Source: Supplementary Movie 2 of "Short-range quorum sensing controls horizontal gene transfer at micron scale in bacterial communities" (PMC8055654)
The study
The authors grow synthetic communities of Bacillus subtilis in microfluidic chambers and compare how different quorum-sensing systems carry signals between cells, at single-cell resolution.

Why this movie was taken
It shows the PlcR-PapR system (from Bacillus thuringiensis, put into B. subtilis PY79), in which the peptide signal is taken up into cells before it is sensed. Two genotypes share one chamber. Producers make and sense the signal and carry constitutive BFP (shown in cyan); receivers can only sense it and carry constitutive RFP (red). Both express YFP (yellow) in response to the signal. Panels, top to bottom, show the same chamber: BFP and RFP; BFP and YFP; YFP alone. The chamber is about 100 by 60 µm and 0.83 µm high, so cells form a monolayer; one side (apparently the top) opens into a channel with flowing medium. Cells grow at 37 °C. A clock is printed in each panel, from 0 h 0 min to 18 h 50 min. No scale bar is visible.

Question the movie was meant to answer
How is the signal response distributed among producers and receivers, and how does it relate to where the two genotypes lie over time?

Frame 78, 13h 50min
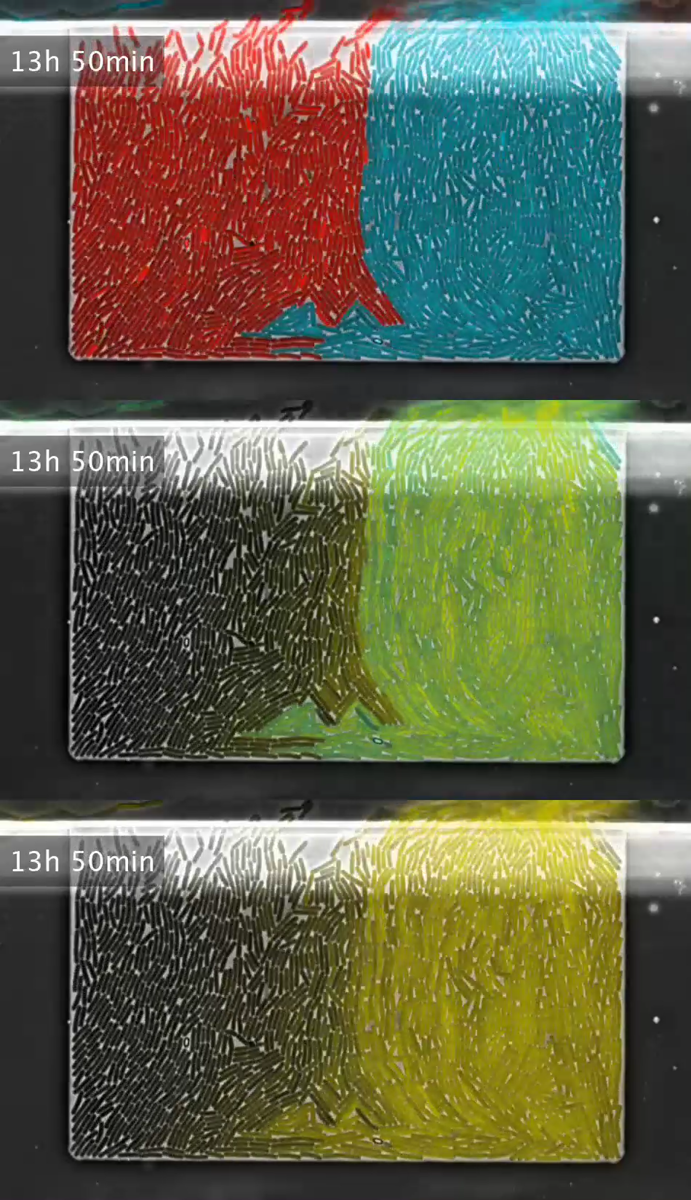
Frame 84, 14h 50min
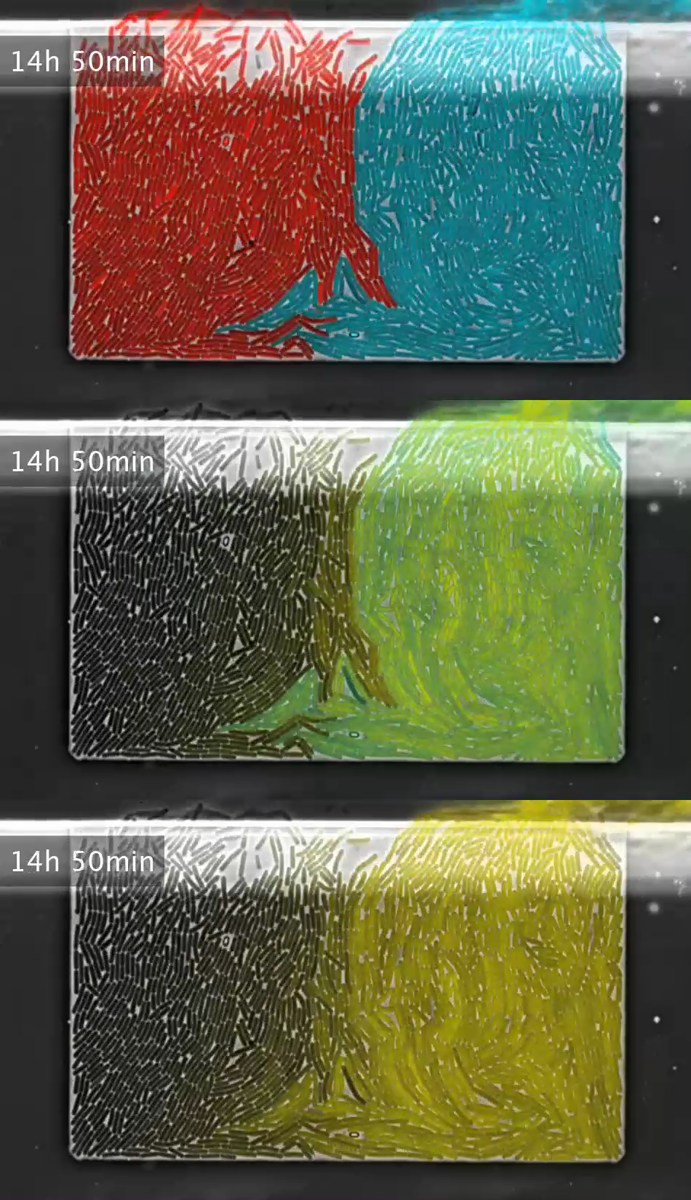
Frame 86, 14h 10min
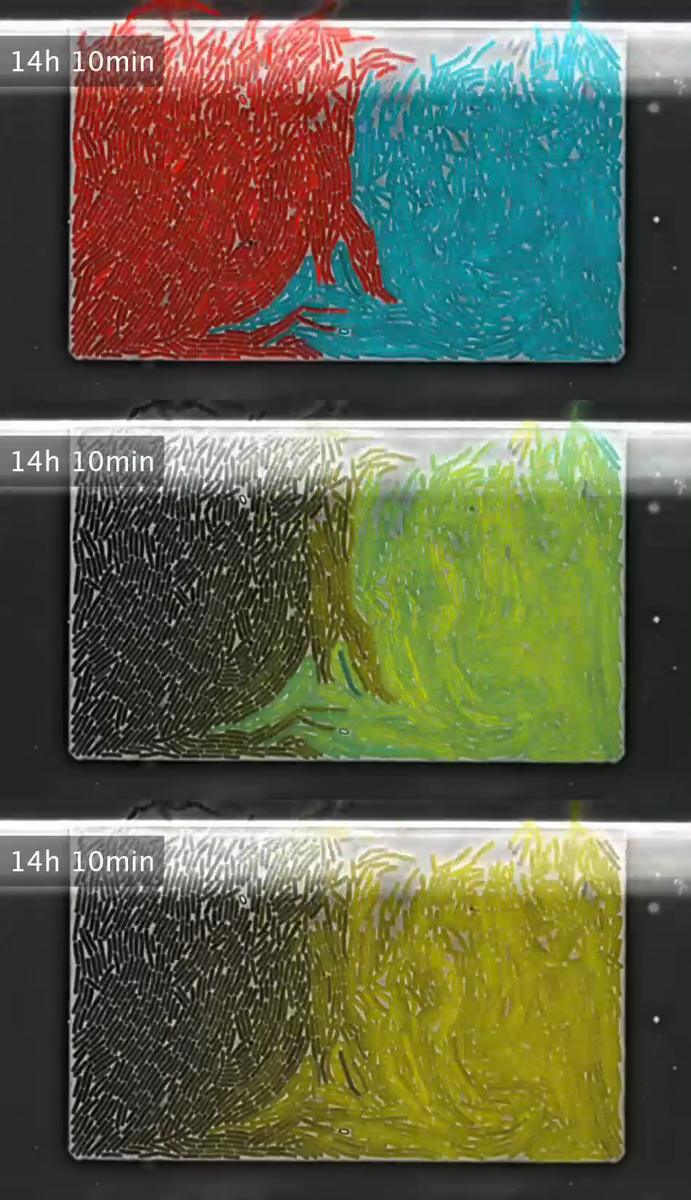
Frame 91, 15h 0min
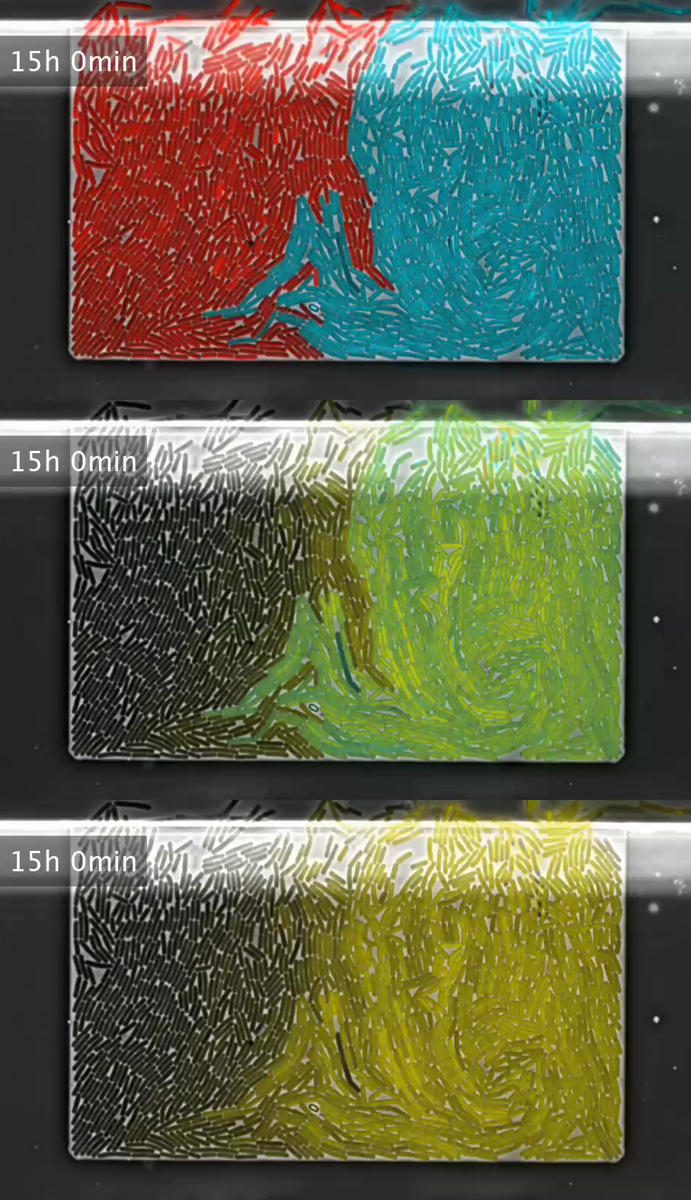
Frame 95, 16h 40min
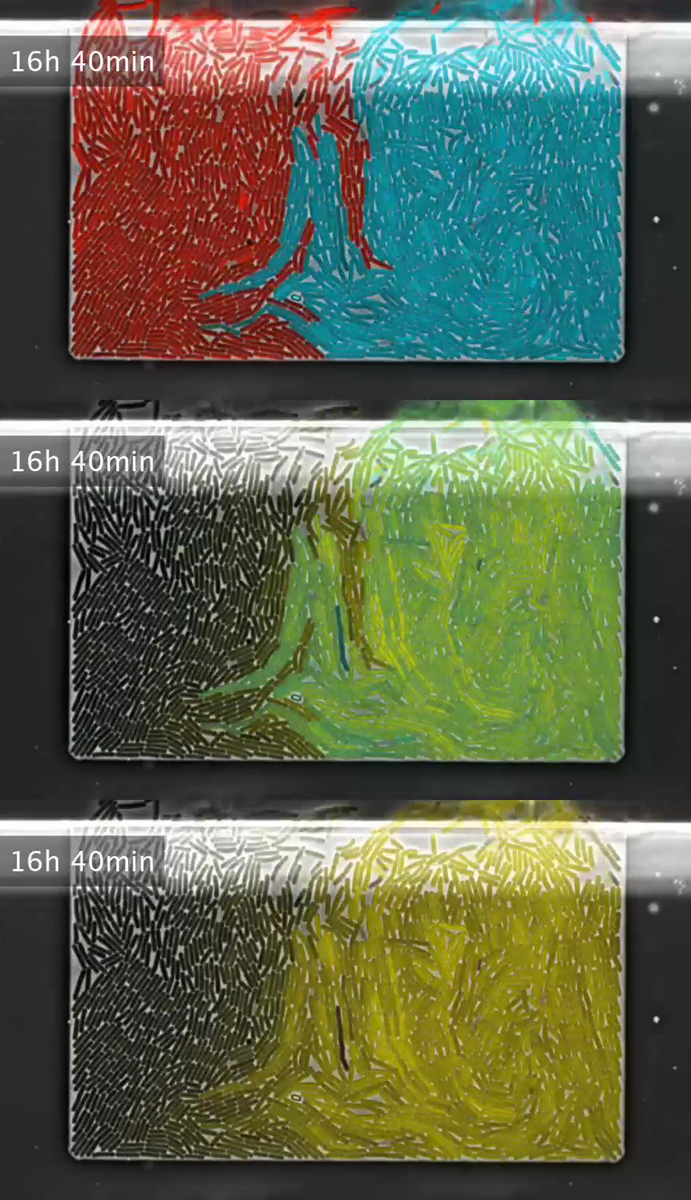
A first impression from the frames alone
A BFP-positive producer stays YFP-poor for about five hours while it filaments and then stalls. Seen: one producer keeps most of its BFP but has far less YFP than neighbouring producers and less than adjacent receivers. It elongates to about 12 µm without visible division, then stops lengthening and is carried out still dim. Nearby receivers respond, so PapR is probably available. Inference: low YFP during elongation fits a specific off state (lost PlcR or reporter function, poor import, a mutation), whereas low YFP after the stall means little synthesis even without growth dilution. The link between division failure and signalling loss is unexplained: DNA damage, a changed cell programme, or a chance pairing are all possible.

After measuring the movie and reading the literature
One filamenting cell stops its signal response
In one film, a single signal-making bacterium stopped adding signal-response colour while it grew about 2.6-fold without visible division and kept making its identity colour, then stopped growing altogether while its neighbours carried on.

First, what could not be tested: the movie has no damage, competence, DNA or membrane marker, the sister cell is too faint to follow, and filaments with normal YFP could not be counted. The cause is open. What follows concerns one cell.

That cell is real. Frames run in order every 10 min although the printed hours are rounded, so frames 77-108 cover about five hours. At frame 73 its YFP is 0.80 of neighbouring producers and its BFP 1.03. YFP falls to 0.39 by frame 83 and is 0.32-0.46 from frame 94; BFP stays at 0.80-0.89 from frame 86. It grows from 4.6 to 12.0 um by frame 91, then stays near 12.7 um while the producer bulk doubles every 96-120 min. No gap divides it in six of six frames. Adjacent receivers are about twice as yellow, so signal was present.

Two checks were added at review. Thin receiver strands among producers show only 0.08-0.19 of the neighbours' BFP, so bleed does not make the plateau. Multiplying concentration by length, and allowing for bleed, total YFP is 0.72 at the start and 0.75 at frames 90-93, whereas total BFP rises from 1.03 to 1.96. YFP synthesis was therefore near zero while constitutive expression continued. This supports the first reader's selective off state during elongation. After the stall neither colour rose, consistent with a general stop. The fit is imperfect: total YFP dips at frames 80-84, when BFP is also low, and the loss had already begun when the record starts.

I put 0.45 on one cell-level event, such as chromosome damage or a rare competence-like state, producing both silence and division failure. A specific lesion coinciding with filamentation gets 0.35. Loss of two of the three tandem YFP copies (strain table) predicts about 0.5 late on, above what is seen.

The combination appears in neither of the two other testable movies. Movie 1, using another quorum system, has two milder YFP-poor strands with normal marker that the detector missed, so partial reporter loss is not special to PlcR and need not involve filamentation. That weakens a causal link.

The inspected text and figures do not report it; Supplementary Fig. 16 shows isolated producers above adjacent receivers, the opposite pattern. The nearest paper opened forces ComK in growing PY79 and obtains elongated, dying cells. Division failure and arrest are known; only an unforced cell whose quorum reporter stops before growth is left, as a single case.

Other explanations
(1) Reporter, plcR or other specific lesion coinciding with filamentation, 0.35. FOR: selective YFP loss; single listed P43-plcR insertion (AES5936); mild YFP-poor strands in Movie 1. AGAINST: two rare events in one cell. The sub-version of losing two of three tandem YFP copies does worse: it predicts 0.47-0.50 at f94-107, observed 0.34-0.40 raw and 0.24-0.31 corrected.
(2) Opp import failure, 0.1: selective for YFP, but untestable here.
(3) No signal locally, <0.03: adjacent receivers and producers respond.
(4) Imaging, thickness or bleed artefact, <0.03: BFP and phase on the same pixels are near normal, bleed 0.08-0.19. A shared dimming of both colours at f78-84 (BFP 0.75-0.83) may exaggerate the YFP dip there.
(5) Chain rather than one filament, 0.15, for the shape claim only: no gaps, no membrane stain. YFP loss would stand.
(6) Light damage (PMC7193368, abstract only) is one possible trigger within the best explanation; only one cell was affected.

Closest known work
PMC12403567 (opened by keyword), nearest opened: ComK forced on in exponential PY79 blocks division and replication, elongates and kills. Same: background, elongation over hours. Differs: forced, population-wide, no quorum reporter. Left as new: one unforced cell whose quorum reporter stops before growth does.
Abstracts only, not opened: PMC4896167 and PMC5118428 (K-state brings growth arrest); PMC7317962 (competent cells halt division, some genes down); PMC9632896 (Tn916 activation arrests division in a subpopulation); PMC13396833 (SOS inhibitor YneA blocks septation); PMC7193368 (violet/blue light halts growth).
PMC8055654 (source, opened): low producer YFP only through small cluster size.

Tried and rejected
Printed clock at face value: labels round the hour. Global-threshold detector fragmented the cell and caught debris; local-ratio version used instead, but it misses mild deficits. YFP-poor strands absent elsewhere: rejected. Movie 1 receiver hits lie mostly at the chamber floor, y about 355, and were not counted as cells. Plateau as pure bleed: rejected, bleed 0.08-0.19 is below the 0.32-0.46 plateau, with the caveat that it was measured in BFP. Loss of two of three YFP copies: disfavoured. Global expression shutdown from the start: rejected because BFP x length doubled. Sister, older ancestors, and a count of normal-YFP filaments: not obtained, cell borders too faint.

